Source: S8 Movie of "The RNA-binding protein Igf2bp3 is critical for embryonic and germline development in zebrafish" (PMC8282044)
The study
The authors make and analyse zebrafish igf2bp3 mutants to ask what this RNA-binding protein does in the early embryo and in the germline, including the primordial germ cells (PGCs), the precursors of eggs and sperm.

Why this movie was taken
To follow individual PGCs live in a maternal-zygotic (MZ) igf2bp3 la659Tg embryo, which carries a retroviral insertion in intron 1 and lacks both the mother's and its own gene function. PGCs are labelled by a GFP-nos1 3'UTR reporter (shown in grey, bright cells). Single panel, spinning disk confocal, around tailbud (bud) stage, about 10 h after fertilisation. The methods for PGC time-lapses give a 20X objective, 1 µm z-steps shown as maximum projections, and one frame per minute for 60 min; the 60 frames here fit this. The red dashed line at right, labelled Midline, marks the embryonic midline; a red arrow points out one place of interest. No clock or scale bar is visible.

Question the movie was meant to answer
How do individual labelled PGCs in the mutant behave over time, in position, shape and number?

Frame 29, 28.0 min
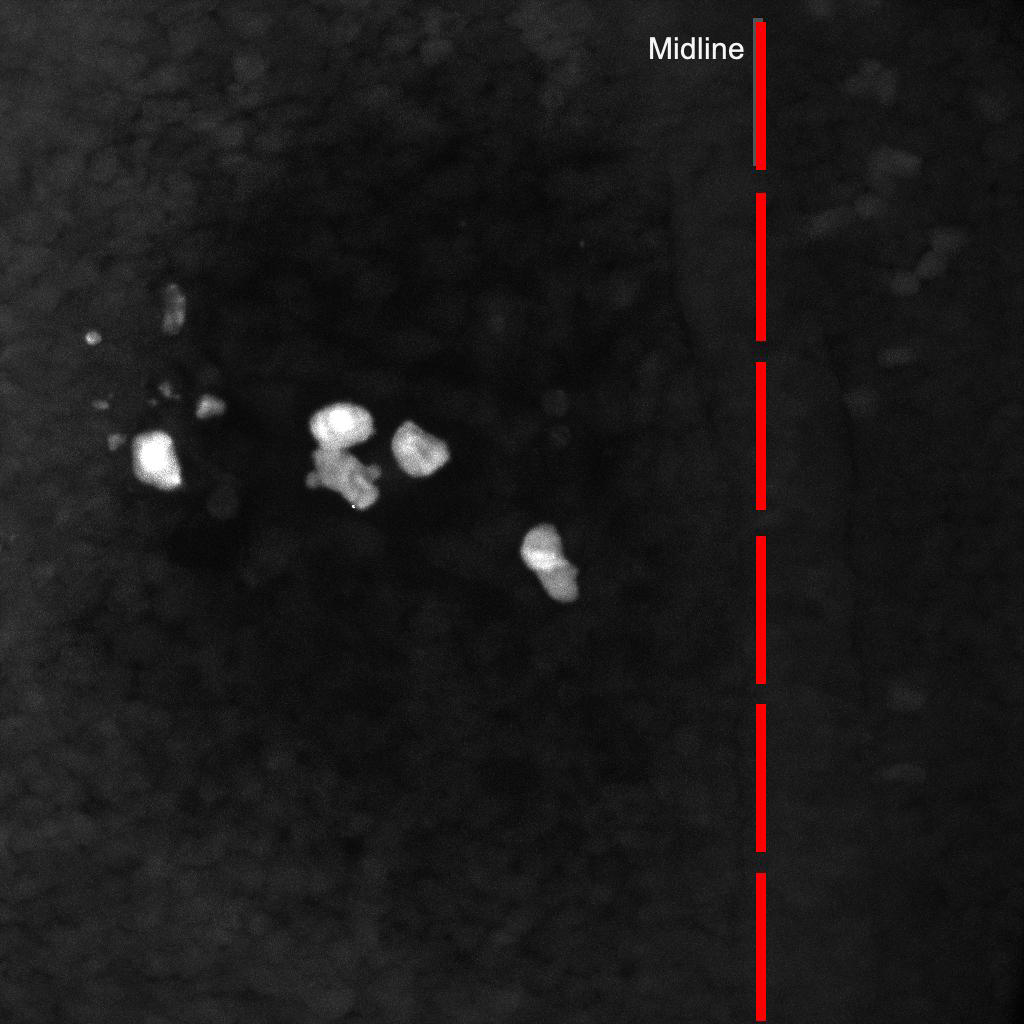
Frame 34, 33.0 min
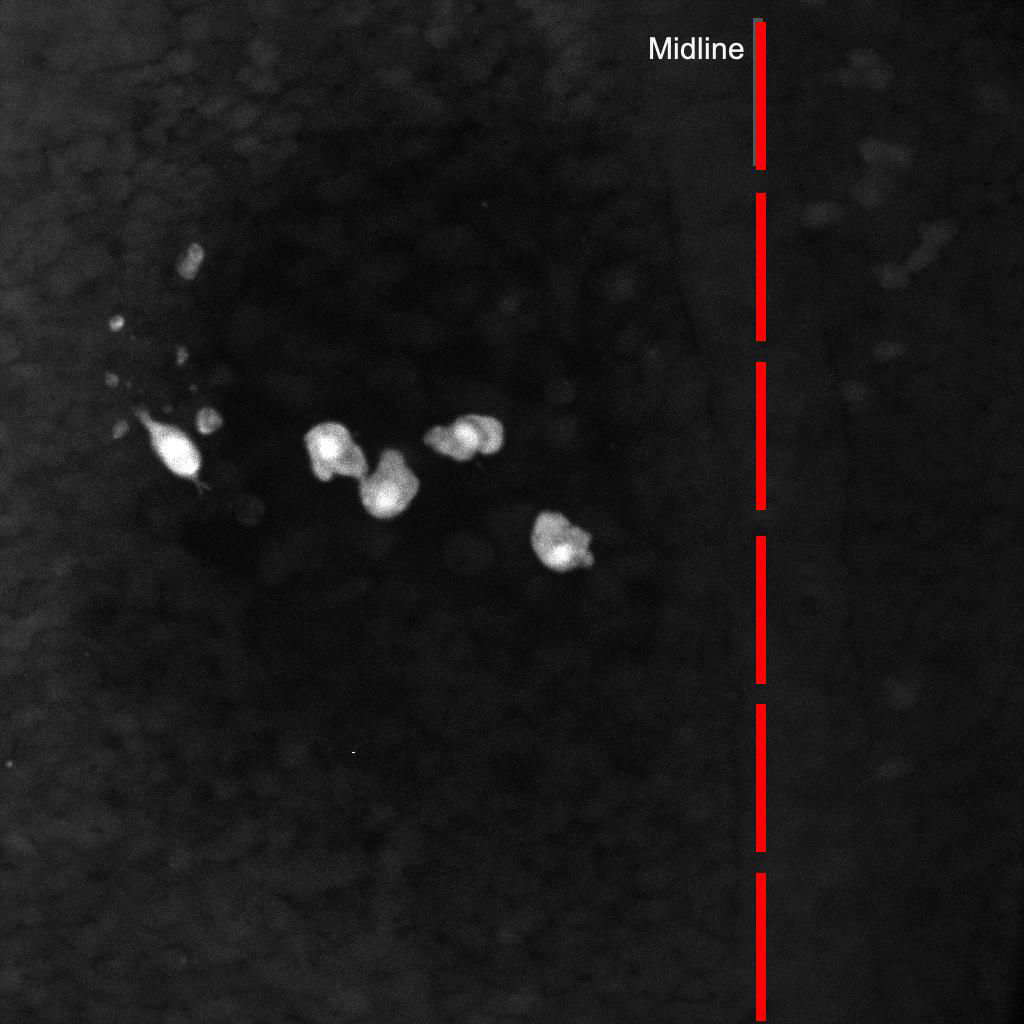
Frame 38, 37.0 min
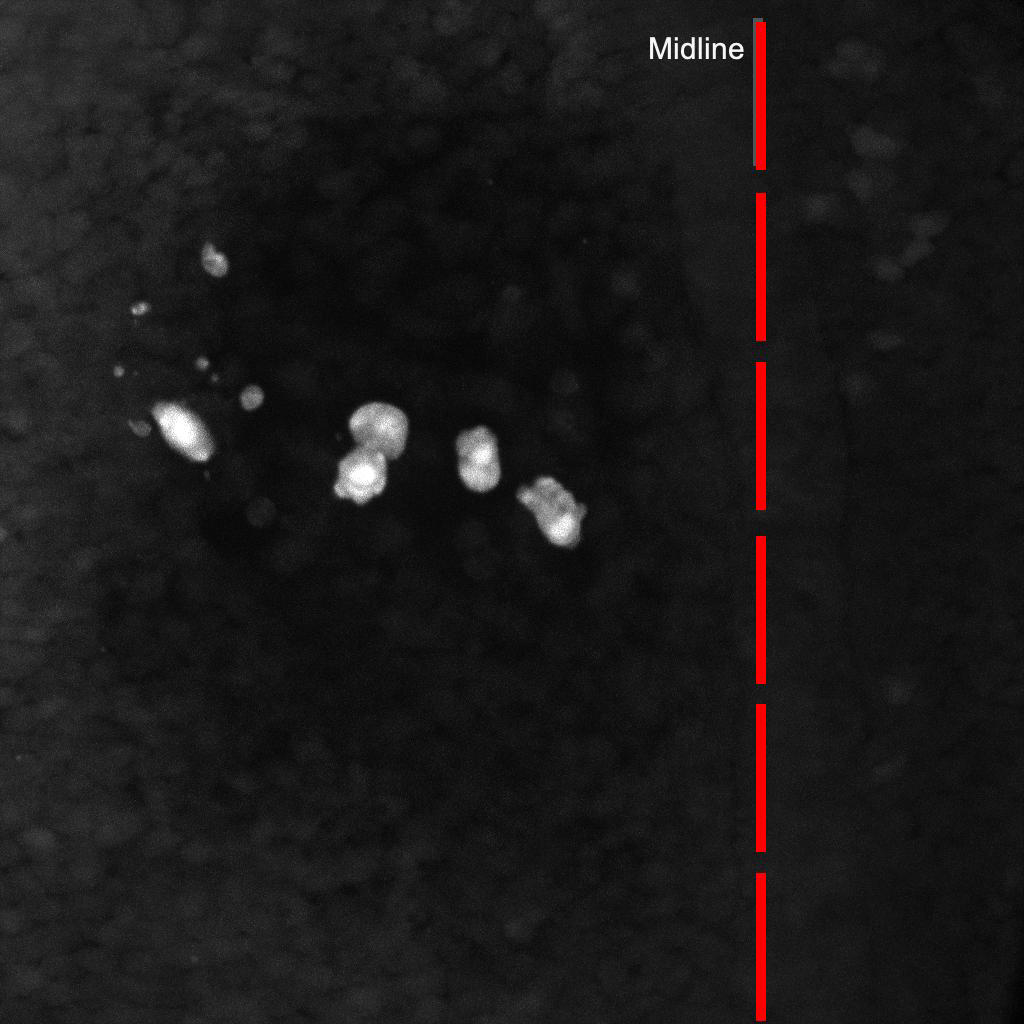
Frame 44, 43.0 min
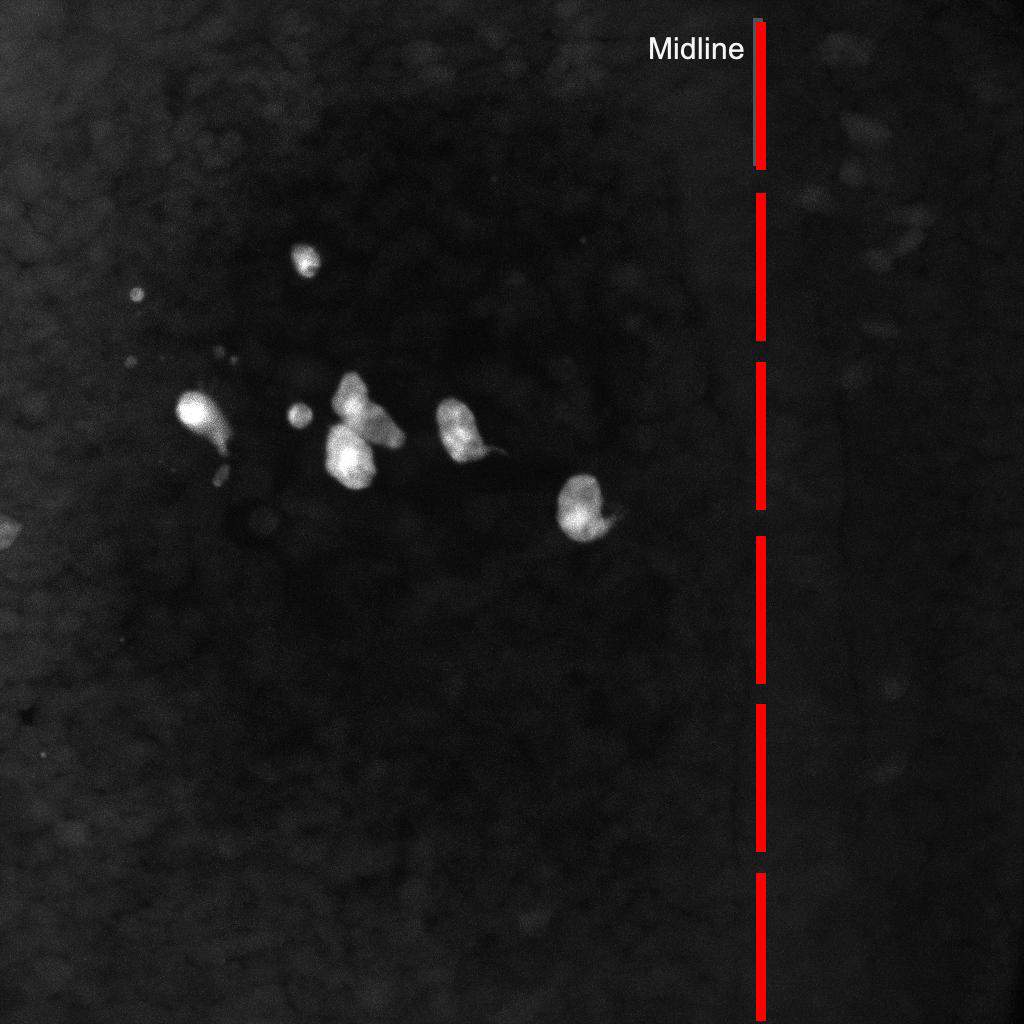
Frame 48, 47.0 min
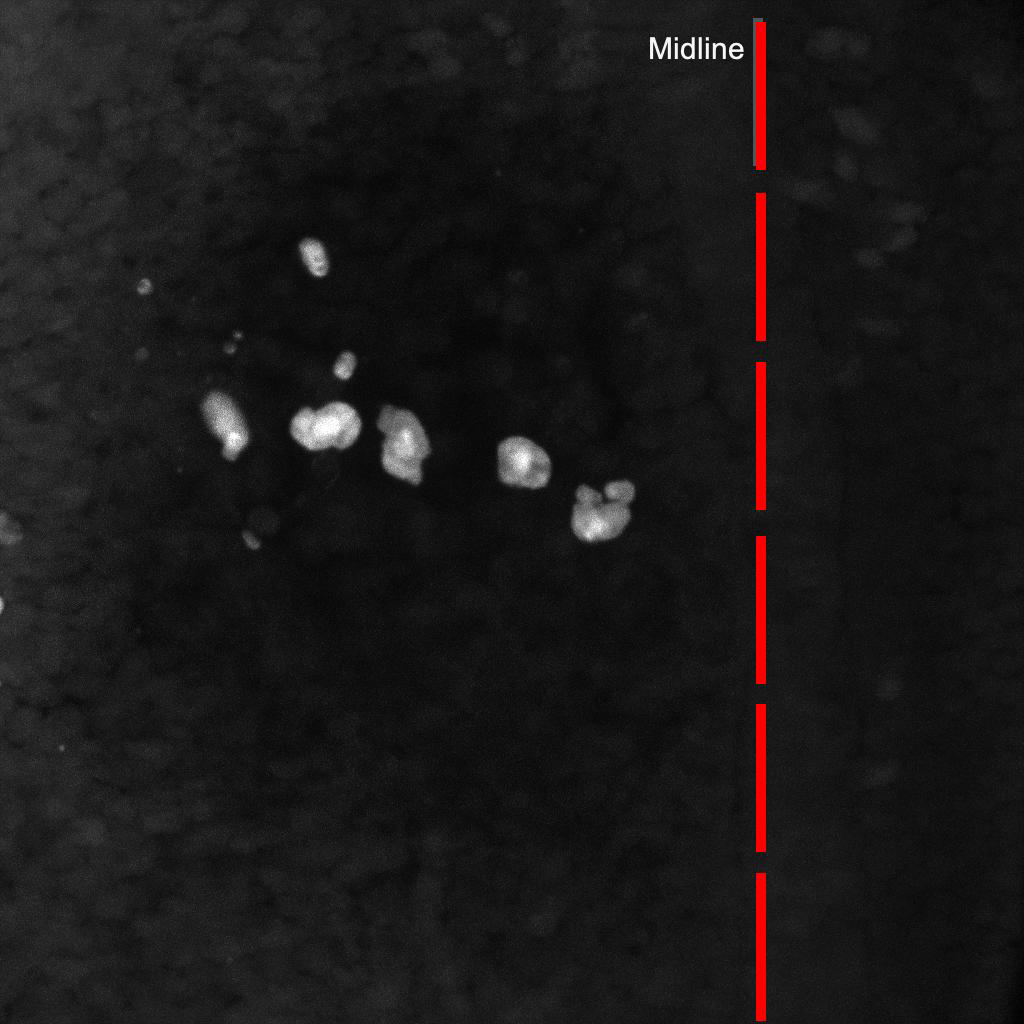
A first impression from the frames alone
Tissue-corrected motion may reverse the reading of which PGC is migrating. A faint round body near the lateral PGC drifts medially by about one and a half PGC diameters from 28 to 59 min. The second PGC gains less than that over the same interval, so much of its medial progress may be passive carriage. The third moves laterally against the same drift, so relative to local tissue it travels much further than its image displacement. Their exchange of places may reflect one persistent migrator and one mostly carried cell, and the lack of a shared direction may partly depend on the reference frame.

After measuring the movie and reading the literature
Tissue flow carries germ cells toward the midline
In four zebrafish embryos, one per movie, subtracting the slide of the surrounding tissue shortens the net journeys of most germ cells that seem to head for the midline, lengthens those of the five 'misplaced' mutant cells, and leaves one cell in the main movie with no inward progress of its own while its neighbour moves outward nearly twice as far as it appears.

What cannot be tested comes first: these are maximum projections, so I cannot show that the measured tissue lies at germ-cell depth. 

Within that limit the first reader's observation holds. From frame 29 to 60 the faint round body moves about 85 px medially, the second PGC 64 px, and the third 94 px laterally. One body is weak evidence, so I measured flow of the dim background with PGCs masked. The method recovers imposed shifts. Flow exceeds 3 px/min laterally and fades toward the midline, and remains when wide margins around PGCs are excluded, as expected of convergence rather than stage drift.

Subtraction changes the reading for two cells. The second PGC's 64 px gain equals the drift on its path; the third moves 167 px laterally relative to tissue. Of five PGCs, three have little medial gain of their own and two move strongly in opposite directions. So 'carried' is supported for net displacement, although the second cell keeps crawling at about 10 px/min, and the idea that disorder comes from the reference frame is not supported.

Evidence against precision: all five tracer bodies moved no further medially than predicted, three near the midline by 6-21 px less, and the round body misses the predicted axial path. I take 20 px as the error. The third cell's reversal survives; the second cell's carriage could be two thirds rather than all.

I then recomputed the paper's measures on its overlaid tracks. In wild-type S2, 7 of 8 lateral PGCs lie between -6 and +24 um of the drift, against 77-112 um travelled; one lateral cell and an upper cell lag. In mutant S3, three of six are carried and three outrun tissue by 40-54 um. Net displacement falls in 12 of 13 cells of these two embryos and rises in all five ectopic S4 cells. Median straightness goes from 0.87 to 0.40, 0.92 to 0.47, and 0.28 to 0.57. The ranking behind Fig 5C thus reverses in these examples, but there is one embryo per condition and ranges overlap. Against a passive view, Fig 6C shows wild-type filopodia skewed to the midline.

The figures and the passages I read report no tissue correction. PMC10110502 already tracks PGCs against somatic nuclei, so the principle is known. What is left is a bud-stage case and a possible confound in a published comparison. Deciding it needs a somatic nuclear label at PGC depth in several embryos of each kind; the cause of carriage is inferred, not shown.

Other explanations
1. The measured texture is a different layer and PGC-layer tissue moves less: about 0.15-0.2. For: single projection; P1, P2 and Q move less than predicted; F1's axial path fails. Against: F1 medially (85 vs 86); A follows the flow in both axes in both halves (relative +1,-3 and +15,-7 px).
2. Stage drift or whole-embryo rotation: under 0.05 for the medial part, since flow grades to near zero at the midline. May feed the common upward motion.
3. X/Y identity swap during contact (frames 13-19, 35-37): about 0.1. Brightness and outlines favour no swap, and X's lateral run in frames 47-60 is after separation.
4. F1 is an independently moving cell: open, as it pauses in frames 37-48; the result no longer rests on it.
5. Behaviour specific to the mutant: not shown. WT S2 also has 2 of 9 cells lagging the flow clearly (7 and upper cell).
6. S4 contrast is position or stage, not genotype: likely and untested; it has no midline label, so its medial sign is assumed.

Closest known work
Nearest: PMC10110502 (opened) tracked zebrafish PGCs relative to H2A-labelled somatic nuclei and registered another movie set 'to correct for gastrulation tissue movement'. Same: PGC motion needs a tissue reference. Differs: manipulated 7-9 hpf embryos; the passages I read give no bud-stage split into carriage and crawling and no igf2bp3 mutant. PMC8260996 (opened): review stating polar PGCs 'move forward relative to neighboring cells'. PMC8282044 (source, opened): uncorrected tracks. PMC6917746 and PMC7250581 seen in search only. Left as new: the bud-stage numbers here and the reversal of the straightness ranking in the paper's own example movies.

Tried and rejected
First PIV was noisy and replaced. Track of body R outran local flow, probably slipped. Most PGC fragments rejected as tracers: some jump about 60 px in two minutes. D/E identity is ambiguous near frames 8-10, so their whole-movie values are not used. Some S2 vectors lock to the static overlay and were excluded. A check read endpoints with y about 20 panel px too low in absolute position; displacements were unaffected but drift was sampled off-place. Checks failed for the same reason (no seeds, wrong tracks). A check corrects it; the values changed by only a few um. In a check S2 tracks 1 and 12 failed the end check and are excluded from straightness. The S2/S3 scale (0.433 um/px) and S4 scale (0.65) are inferred; straightness does not depend on them.

